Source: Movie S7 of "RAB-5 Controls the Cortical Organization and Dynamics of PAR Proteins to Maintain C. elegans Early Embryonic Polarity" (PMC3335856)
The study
The authors deplete regulators of endocytosis by feeding RNAi in C. elegans and film early embryos, to test what these regulators, mainly the early endosome GTPase RAB-5, do in embryonic polarity and at the cell cortex.

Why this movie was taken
It is the RAB-5-depleted member of a pair; Movie S6 is the wild-type counterpart. It shows one rab-5(RNAi) embryo during the polarity maintenance phase, the period after polarity is set up and before the zygote divides. The embryo expresses dMoe::GFP, the actin-binding domain of Drosophila Moesin fused to GFP, which marks actin filaments (shown in grey, brighter where there is more marker). Imaging is TIRF, which detects only fluorescence within about 200 nm of the coverslip, so the view is of the cortex and not the cell interior. Single panel, one channel. Frames are 1 s apart, 301 frames (about 5 min), played at 10 images/s. No clock or scale bar is visible in the frames supplied. Anterior is to the left in the paper's figures; this is not stated for the movie.

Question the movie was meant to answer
How is cortical actin organised in an embryo depleted of RAB-5, and how does it change over time, compared with wild type?

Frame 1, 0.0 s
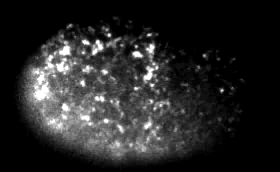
The one-cell C. elegans embryo carries a thin shell of actin filaments, myosin and crosslinkers just under its membrane. During polarity establishment, actomyosin flow carries actin and the anterior PAR proteins toward one end; in the maintenance phase, PAR antagonism and CDC-42-dependent actomyosin hold the two domains apart until division. Endocytosis works at this same cortex: actin helps membrane buds invaginate and pinch off, and RAB-5 then drives the fusion of new vesicles into early endosomes. Depleting RAB-5 tests whether this traffic feeds back on the cortex that sustains polarity.

Here the cortex is still asymmetric: dMoe-marked actin is dense in the left half, probably the anterior, and sparse in the other, although uneven contact with the coverslip could exaggerate the difference. Within the rich domain, F-actin is concentrated in compact, irregular patches, some merged into larger clumps, with only a faint mesh and a few short bundles between them. Moesin-marked wild-type zygotes also carry discrete anterior puncta at this phase, with a few at the far posterior (PMC2323969), so foci alone do not signal RAB-5 loss. The patches could be branched actin, actin on endocytic membrane, contractile actomyosin clusters, or filopodia, which gather anteriorly around the start of this phase in other work (PMC6679585); dMoe cannot separate these. One frame gives no lifetimes. What follows should show whether the patches turn over and whether the asymmetry holds.

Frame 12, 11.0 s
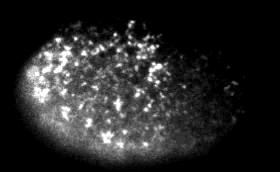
The cortex is rebuilding its actin patches within seconds while keeping the domain-scale asymmetry, so the pattern is a dynamic steady state. Near the boundary of the rich domain, one compact clump holds together for about 7 s and then breaks into smaller puncta by 11 s. The neighbouring cluster lengthens and thickens by 4-6 s, then loosens into a chain of separate foci. In mid-domain, a paired patch fades by about 7 s, while another builds up nearby from about 4 s and is still bright at 11 s.

Patches grow and dissolve nearly in place with little common drift, which suggests local filament assembly and disassembly more than sustained cortical flow. A patch moving deeper than the TIRF field would also vanish, but that explains fragmentation poorly. RAB-5 loss has therefore not frozen cortical actin. Lifetimes of seconds would suit endocytic actin or contractile foci, so patch identity stays open. The sparse domain remains actin-poor, with only transient small puncta.

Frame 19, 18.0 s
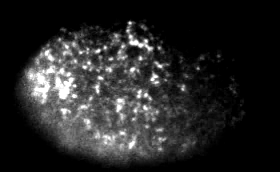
The anterior-side cortex is gathering F-actin into larger assemblies while dismantling others nearby. Near the pole of the rich domain, the chain of patches bright at 11 s thins out. From 14 s, foci next to it brighten and crowd together, merging by 17 s into a large clump that persists at 18 s. On one flank, separate foci likewise join into a nearly continuous bar by 16 s. Meanwhile the boundary cluster falls apart by 14 s, and a mid-domain patch stays compact until about 16 s before weakening.

Patches joining over 3-4 s, with no domain-wide flow, could reflect brief local actomyosin contraction or a burst of assembly filling the gaps; without a myosin marker these cannot be separated. Clumps this size are unlikely to be single endocytic sites, though they could be clusters of them. In mid-domain, a short bundle appears by 14 s and resolves into two foci by 17 s, so filaments and patches probably interconvert. The actin-poor domain gains only small puncta, so the asymmetry holds.

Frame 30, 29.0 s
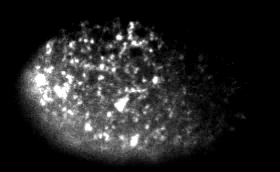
The anterior-side cortex is building one long-lived F-actin assembly while partly dismantling another, so patch lifetimes vary more than the earlier notes implied. In mid-domain, a loose, lobed patch fills in from 20 s and becomes a compact wedge by 27-29 s. It gains dMoe signal and area without visibly pulling in its neighbours, which favours local actin assembly over contraction of existing filaments alone. If the embryo is about 50 µm long, the wedge is a few micrometres across, too large for a single endocytic bud. Beside it, separate foci give way to a short, nearly continuous bundle between 24 and 29 s.

Nearer the pole, the large clump stays massive until about 25 s, then shrinks and breaks up by 29 s. A thin bundle at 20 s is largely gone by 24 s, while a small mid-domain punctum persists throughout in place. The cortex thus probably carries several actin populations with different turnover. Without domain-wide flow, the actin asymmetry holds.

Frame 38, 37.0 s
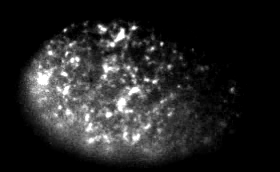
The rab-5(RNAi) cortex assembles a second large F-actin wedge while its first one wanes, so large clumps seem to be a recurring, transient state of this domain. Along the domain's flank, a single punctum at 29 s enlarges, elongates by 32-33 s as it links to a short chain of foci, and fills into a wedge by 36-37 s. The neighbouring column of foci thins meanwhile. Nucleation around an existing focus fits the early growth, but short-range contraction could supply the later merging. The mid-domain wedge stays compact to about 34 s, then narrows, while the bundle beside it thickens into a bar.

Another group of foci gathers into a mesh-like patch by 36 s, and a clump near the pole dwindles. A pair of puncta occupies nearly the same site at both ends of the interval, arguing against sustained flow there. The sparse domain gains one small punctum near its pole, visible from about 33 s, but remains actin-poor, so the asymmetry persists.

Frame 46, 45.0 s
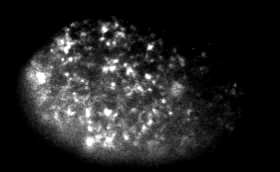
The rab-5(RNAi) cortex is now taking down both large F-actin wedges while starting new assemblies elsewhere, so large clumps are transient even without normal RAB-5 levels. The mid-domain wedge and its bar are still massive at 38 s, thin at 40-41 s and are largely gone by 44 s, leaving scattered foci. The flank wedge narrows from 40 s and splits into puncta by 42-45 s. Both fade or fragment in place, favouring filament disassembly or loss of crosslinking over transport away, although retreat from the TIRF field could contribute.

Toward the pole, the paired puncta give way to a short bundle by 40-41 s, which breaks into foci afterward. Nearby, foci and mesh gather from 42 s into a new clump by 45 s. A softer, rounded patch emerges near the domain boundary at 42-43 s; it could be fresh actin meshwork or membrane pressing closer to the coverslip. The polar clump shrinks but lasts, and a mid-domain focus also outlasts these changes, supporting unequal turnover, and the actin asymmetry holds.

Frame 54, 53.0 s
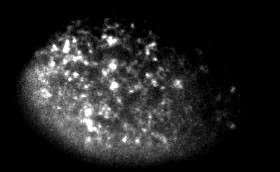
The rab-5(RNAi) cortex is dismantling its longest-lasting F-actin clump while building actin elsewhere. The polar clump has been shrinking, but a compact core stays bright through 50 s, then weakens by 52 s and leaves only scattered signal by 53 s, so it was long-lived but not permanent. A small mid-domain focus that appeared at about 45 s dims to a faint remnant at 46-48 s, then brightens from 49 s at the same site and grows into a larger, compact patch. Because a remnant stays visible, renewed assembly on a surviving focus is the simplest reading, though movement out of and back into the TIRF field remains possible.

At the domain boundary, the soft rounded patch condenses into bright foci, which favours actin assembly over membrane simply pressing closer. Toward one flank, a ring of foci around an actin-poor gap becomes a compact clump by 52-53 s, perhaps through local contraction or filament assembly between foci. On the opposite flank, the new clump is strongest around 46-50 s, then thins somewhat. Only isolated puncta appear in the sparse domain, so the asymmetry persists.

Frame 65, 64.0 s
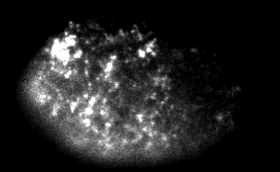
The rab-5(RNAi) cortex concentrates F-actin into a large flank assembly near the anterior-side pole, while dismantling smaller ones around it. Separate foci there crowd together from 57 s, a neighbouring chain shortens toward them, and by 62-64 s they form one nearly continuous, bright mass. The shortening suggests local actomyosin contraction, but the original foci also brighten and enlarge roughly in place, so new filament assembly probably contributes.

In mid-domain, two foci connect into a short bundle by 57-58 s, which thickens by 60 s and partly separates into foci again by 62 s, further evidence that bundles and patches interconvert. The nearby mid-domain focus shrinks at 57 s without vanishing, regrows on its site by 59 s, becomes linked to the bundle by a thin curved strand at 58-62 s, and weakens by 64 s. It behaves like one surviving focus whose actin content fluctuates.

The rounded boundary patch disperses, while another boundary cluster compacts from about 60 s. Without domain-wide flow, the sparse domain stays actin-poor.

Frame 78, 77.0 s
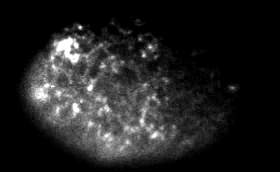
The rab-5(RNAi) cortex is shifting part of its F-actin from compact patches toward a finer network, while the flank assembly near the pole holds on. In mid-domain, the short bundle fades by 68-70 s and the foci beside and below it thin out by 75 s. Thin filaments or bundles then become visible around actin-poor gaps at 75-77 s, one ending at a remaining focus. Nearer the domain boundary, a focus that had lasted since 64 s gains a thin bundle running from its site by 77 s. Filaments may be elongating from these foci, or fading patches may simply be exposing a mesh that was already there.

The flank assembly stays massive but becomes notched and somewhat smaller by 77 s, so loss has probably begun at its edges. The other boundary cluster holds until 73 s, then loosens into separate puncta. One compact focus below the pole brightens by 66 s and stays nearly in place, again showing unequal turnover without sustained flow. The sparse domain gains only one bright punctum near its pole.

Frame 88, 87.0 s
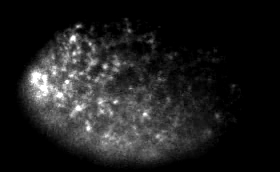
The rab-5(RNAi) cortex dismantles its flank assembly while building a new one at the anterior-side pole. The flank mass becomes an open C by 79 s and separates into two bodies by 80 s. At 84-85 s it is reduced to thin strands and foci around actin-poor gaps, and by 87 s to one bright focus and scattered puncta. It therefore opens from within as well as at its edges, which refines the last note. The pieces stay roughly in place, so disassembly or loss of crosslinking fits better than transport. The strands may be sturdier bundles left as denser actin is lost, or bundles newly formed.

Actin at the pole condenses into a bar by 84-85 s, then becomes a ring-like clump with a new lobe by 87 s, probably through local assembly. No stream of foci links the two sites. The boundary bundle is gone by about 80 s, and a compact focus brightens near its site from 84 s. The sparse domain loses its bright punctum and stays actin-poor.

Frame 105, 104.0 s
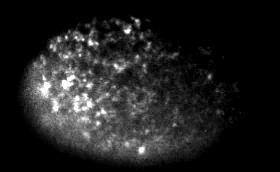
The rab-5(RNAi) cortex breaks up its polar actin clump while building a compact assembly just inboard of it. There a lone focus gives way to an elongated chain by 90 s, which fills into a dense clump by 93 s. The clump stays almost stationary through 101 s and is smaller by 104 s. Fast, in-place growth followed by a plateau fits a burst of local filament assembly, perhaps compacted by myosin, then balanced turnover.

The polar clump fades into diffuse signal and scattered foci by 96-98 s. Actin then recondenses nearby as a short bar at 101 s and a lobed clump at 104 s, suggesting that the region remains primed for assembly. Along the flank, a wedge forms by 96 s and shrinks by 104 s, while neighbouring foci brighten into a cluster around small actin-poor gaps.

A discrete focus holds its place until 98 s but is nearly gone by 101 s, so stability need not end gradually. The sparse domain gains only a small punctum, preserving the asymmetry.

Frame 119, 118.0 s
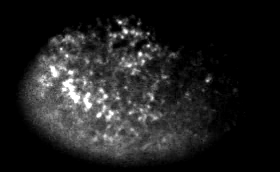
The rab-5(RNAi) cortex joins separate F-actin clumps into a diagonal band inboard of the pole, as the polar clump itself disperses. The inboard clump, smaller at 104 s, recovers into a solid mass by 109-111 s, so it was not in final decline. It loosens into lobes by 113 s and by 116-118 s nearly meets one of two bodies derived from the ring-like cluster beside it; the other body stays separate. Because both sites remain roughly in place and the gap fills, local assembly or bridging filaments fit better than one clump being pulled into the other, though short-range contraction could help.

Foci along one flank fade into faint mesh, while nearer the domain boundary new foci gather around actin-poor gaps. A compact focus on the opposite flank stays bright to 110 s and then dims steadily, disappearing by 116-117 s, so foci can also be lost gradually. One sparse-domain punctum persists throughout almost in place and brightens, so not all puncta there are brief. The domain-scale asymmetry holds.

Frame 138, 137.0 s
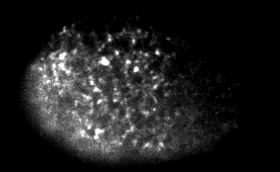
The rab-5(RNAi) cortex dismantles its diagonal actin band, leaving smaller, scattered foci at its site. The band's two bodies nearly fuse at 121 s, but by 124 s the part nearer the pole has loosened into a mesh. This mesh fades through 131-134 s, leaving separate puncta by 137 s. The band opens roughly in place, so filament disassembly or loss of crosslinking fits better than transport away.

Assembly continues elsewhere: in mid-domain, two adjacent foci at 128 s become one compact focus by 131 s, which brightens and holds its place through 137 s. Their joining could be short-range contraction, but the added signal suggests new assembly too. Foci also gather near the pole, and one flank clump persists from 128 s. Detail sharpens across the whole field within one second at 137 s, which fits regained focus, so the crisp small foci there are partly optical; the loss of the band is real, since its site stays dim afterwards.

The lasting sparse-domain punctum fades by about 128 s, and the domain-scale asymmetry holds.

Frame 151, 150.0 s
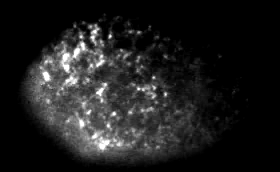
The rab-5(RNAi) cortex reassembles scattered foci into large clumps and bundles near the anterior-side pole. Just inboard of the pole, a faint streak at 146 s becomes a bright focus with a straight bundle and thinner arms by 148 s, then loosens by 150 s. Formin-driven elongation from a focus could be this fast (about 1 µm/s in other work on this zygote), but the earlier streak suggests that existing filaments were also bundled.

The mid-domain focus stretches into a bar by 144 s, connects with foci toward the flank by 146 s, and leaves only a thinner strand by 150 s. Meanwhile, a focus at the pole persists from 139 s nearly in place, and neighbouring flank foci thicken into elongated clumps.

Actin thins in mid-domain from 144 s, perhaps through local contraction or disassembly. The sparse domain stays actin-poor.

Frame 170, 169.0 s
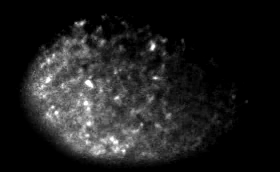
The rab-5(RNAi) cortex loosens several of its large F-actin clumps into chains of foci and mesh. The flank clumps near the anterior-side pole last to 156 s, split into a chain of foci by 160 s and lose most of their signal by 166 s. The opposite flank clump grows through 163 s, then loosens. Thin strands are visible in mid-domain at 160-166 s, so actin is probably shifting from dense patches into filaments, although loss of patches may also expose existing mesh. Detail drops by about a third across the whole field within one second at 168 s, which fits a slip of focus, so the smooth mesh at 169 s overstates the change.

Several foci escape this turnover. One inboard of the pole holds its site from 160 to 169 s and dims only slightly on the way, which suggests that assembly and loss are balanced there. Another near the domain boundary stays put from 160 s while brightening, arguing against sustained flow there.

The clumps keep forming and dispersing at separate places, so local cycles and a slow cell-cycle change both remain possible. The asymmetry holds.

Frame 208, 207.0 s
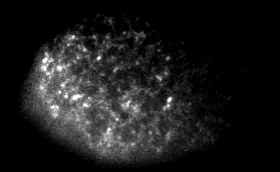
The rab-5(RNAi) cortex again builds large clumps and takes them down, as repeated local assembly would predict. Inboard of the anterior-side pole, a short column of foci fills into a clump by 175 s and a larger two-lobed mass by 182 s. It separates into two bodies by 188 s; one is gone by 194 s, while the other stays compact nearly in place and thins to a small bar by 207 s. This unequal fate of neighbouring pieces suggests that local filament turnover, more than a domain-wide signal, sets clump lifetime.

A flank clump forms over the same period, opens into a loop by 194 s and has dispersed by 207 s. The long-lived focus nearby holds its site to 182 s, spreads into an irregular patch by 188 s and disappears by 194 s. At the domain boundary, an elongated focus persists from 194 s and resolves into a pair. The sparse domain stays actin-poor.

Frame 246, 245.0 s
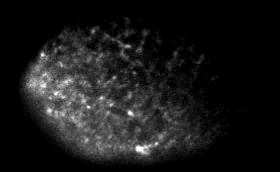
The rab-5(RNAi) cortex links actin sites near the anterior-side pole into a band, then dismantles it. Foci inboard of the pole brighten by 213 s and fill into a clump by 220 s; by 226 s this joins a focus at the pole in a nearly continuous diagonal band. The pole focus stays almost in place from 213 to 239 s while the gap fills, so local assembly or bridging filaments fit better than one site being pulled to the other. The band splits by 232 s, leaves separate foci at 239 s and is nearly gone by 245 s.

A lone inboard focus grows into a clump on its own site by 226 s, then fragments by 239 s. On one flank, a new clump appears by 239 s and remains, trailing a short chain, as strands branch on the opposite flank.

A few faint strands reach into the sparse domain, but its signal relative to the rich domain has not risen, so the asymmetry holds. The more tapered pole and its haze could mean changing cell shape or coverslip contact.

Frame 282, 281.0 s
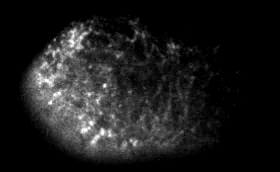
The rab-5(RNAi) cortex has begun to move as a sheet while its clumps keep turning over. From about 245 s foci creep toward the anterior-side pole, and from about 267 s nearly the whole visible cortex also slides across the long axis, from one flank toward the other, at roughly 0.1 µm/s if the embryo is about 50 µm long. The cell outline stays put, so stage drift does not explain it. In other work, cortical flow around the long axis appears directly before the contractile ring forms and is enhanced by compression (PMC6803361), so this is probably the approach of division.

The flank clump and a bright mid-domain focus last to 251-253 s and are gone by 257 s, when finer mesh dominates. New foci gather inboard of the pole by 263 s, compact into a clump by 269 s and split by 275 s as they are carried along. Dense actin builds along the upstream flank through 281 s, perhaps brought into view by the movement.

Just past mid-cell, thin, roughly parallel strands across the long axis are clearest at 281 s. Flow that compresses the cortex aligns filaments this way before cytokinesis (PMC5117871); here the drift is slower at the pole than behind it, so compression is plausible, but no furrow is visible. The anterior-side enrichment keeps its contrast.

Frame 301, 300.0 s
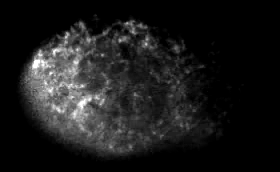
The rab-5(RNAi) cortex now sweeps across the long axis as one sheet, and the sweep accelerates: about 0.2 µm/s at 283-290 s and 0.4 µm/s at 290-299 s if the embryo is about 50 µm long, with a slower drift toward the anterior-side pole. Wild-type rotational cortical flow just before cytokinesis reaches a similar speed, 23 µm/min, in compressed embryos (PMC6803361). The cortex could be flowing, or the whole cell could be turning in its eggshell; this view of the cortex cannot tell.

Much of the change in pattern is therefore transport. Dense actin from the upstream flank is carried into view and forms a finer, more continuous network around the pole, while clumps on the opposite flank shrink as they reach the downstream edge and are gone by 290 s. An actin-poor gap already present at the upstream flank moves inward with the network and stands out as a rounded, sharp-edged area at 292-297 s. It could be a boundary between bulged and flattened cortex passing through the field, a bleb, or cortex lifted from the coverslip. The flank outline becomes notched beside it.

Inboard foci still join into a bar by 300 s, so local assembly continues during the sweep. The transverse strands give way to patchy mesh by about 294 s, and no furrow forms before the film ends. The pole-side enrichment survives.

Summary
The one-cell embryo maintains polarity beneath a thin actomyosin cortex, which is also where endocytic vesicles form before RAB-5 drives their fusion into early endosomes. With RAB-5 depleted, dMoe-marked F-actin stayed denser in the presumed anterior half throughout the movie. At 0 s it formed compact patches over a faint mesh. These patches were repeatedly built and dismantled: wedges rose and fell between 20 and 45 s, a flank assembly filled by 64 s and opened by 77-87 s, and a diagonal band near the pole was gone by 137 s. Further clumps peaked near 182 and 226 s. Until about 240 s most clumps grew and faded in place, at times that differed between regions, which favours local filament assembly, disassembly and crosslinking, perhaps with short-range contraction, over domain-wide flow. Some foci held their sites for tens of seconds. Then the cortex began to move as a sheet: it crept toward the anterior-side pole from about 245 s and slid across the long axis from about 267 s, accelerating to roughly 0.4 µm/s by 290-299 s. Transverse strands appeared past mid-cell (clearest at 281 s) and were lost by about 294 s, and a finer network, partly carried in from the flank, dominated by 300 s. No furrow formed before the film ended.

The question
The movie answers this for one RAB-5-depleted embryo. F-actin is enriched toward one pole in foci and clumps over a finer mesh, and these turn over within seconds to tens of seconds. The contrast between the two halves does not weaken: signal in the posterior-side half, relative to the anterior-side half, goes from about 0.4 early to about 0.3 late. RAB-5 depletion has therefore neither frozen cortical actin nor abolished its asymmetry. The wild-type counterpart, Movie S6, also starts asymmetric, turns from a mesh with bundles into discrete foci and clumps, and covers a similar fraction of the anterior cortex with them (about 12-16%, against 10-15% here). Its pattern changes at a similar or slightly faster rate: pattern correlation after 10 s is 0.31-0.43, against 0.42-0.46 here before the late movement. That difference is small, comes from one embryo each, and could reflect stage or coverslip contact. The obvious clumping is thus not specific to RAB-5 loss in this pair. The wild-type film shows no late sliding, but it probably covers an earlier stage. Stage-matched films of several embryos, with a measure of depletion, are needed to find a real difference.

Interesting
1. Some foci dim and regrow at the same place (mid-domain, 46-53 and 57-59 s). A faint remnant stays visible, so actin may be rebuilt on a surviving site; filopodia, known anteriorly in this zygote (PMC6679585), could also look like this. Confidence is moderate for the recurrence and low for the cause. Tracking with Arp2/3, formin, clathrin and membrane markers would test it.

2. Large assemblies recur and may open from within (64-87, 175-207 s), but regions are not synchronised and the domain as a whole shows no clear period. A RhoA oscillator of about 30 s drives myosin pulses in this zygote (PMC5354522); local, unsynchronised pulses could fit, but nothing here reports RhoA. Imaging a RhoA sensor and myosin with dMoe, with correlation analysis by region, would test this.

3. The late slide across the long axis resembles the rotational flow seen just before the contractile ring in wild-type zygotes, which strengthens under compression (PMC6803361). The movement itself is clear; whether it is cortical flow or a turn of the whole cell, and whether it owes anything to RAB-5 loss, is not. A sharp-edged actin-poor area carried along with it (292-297 s) could be a flow front, a bleb or lifted cortex. Histone, membrane and yolk-granule markers, filmed through cytokinesis in both genotypes at controlled compression, would separate these.

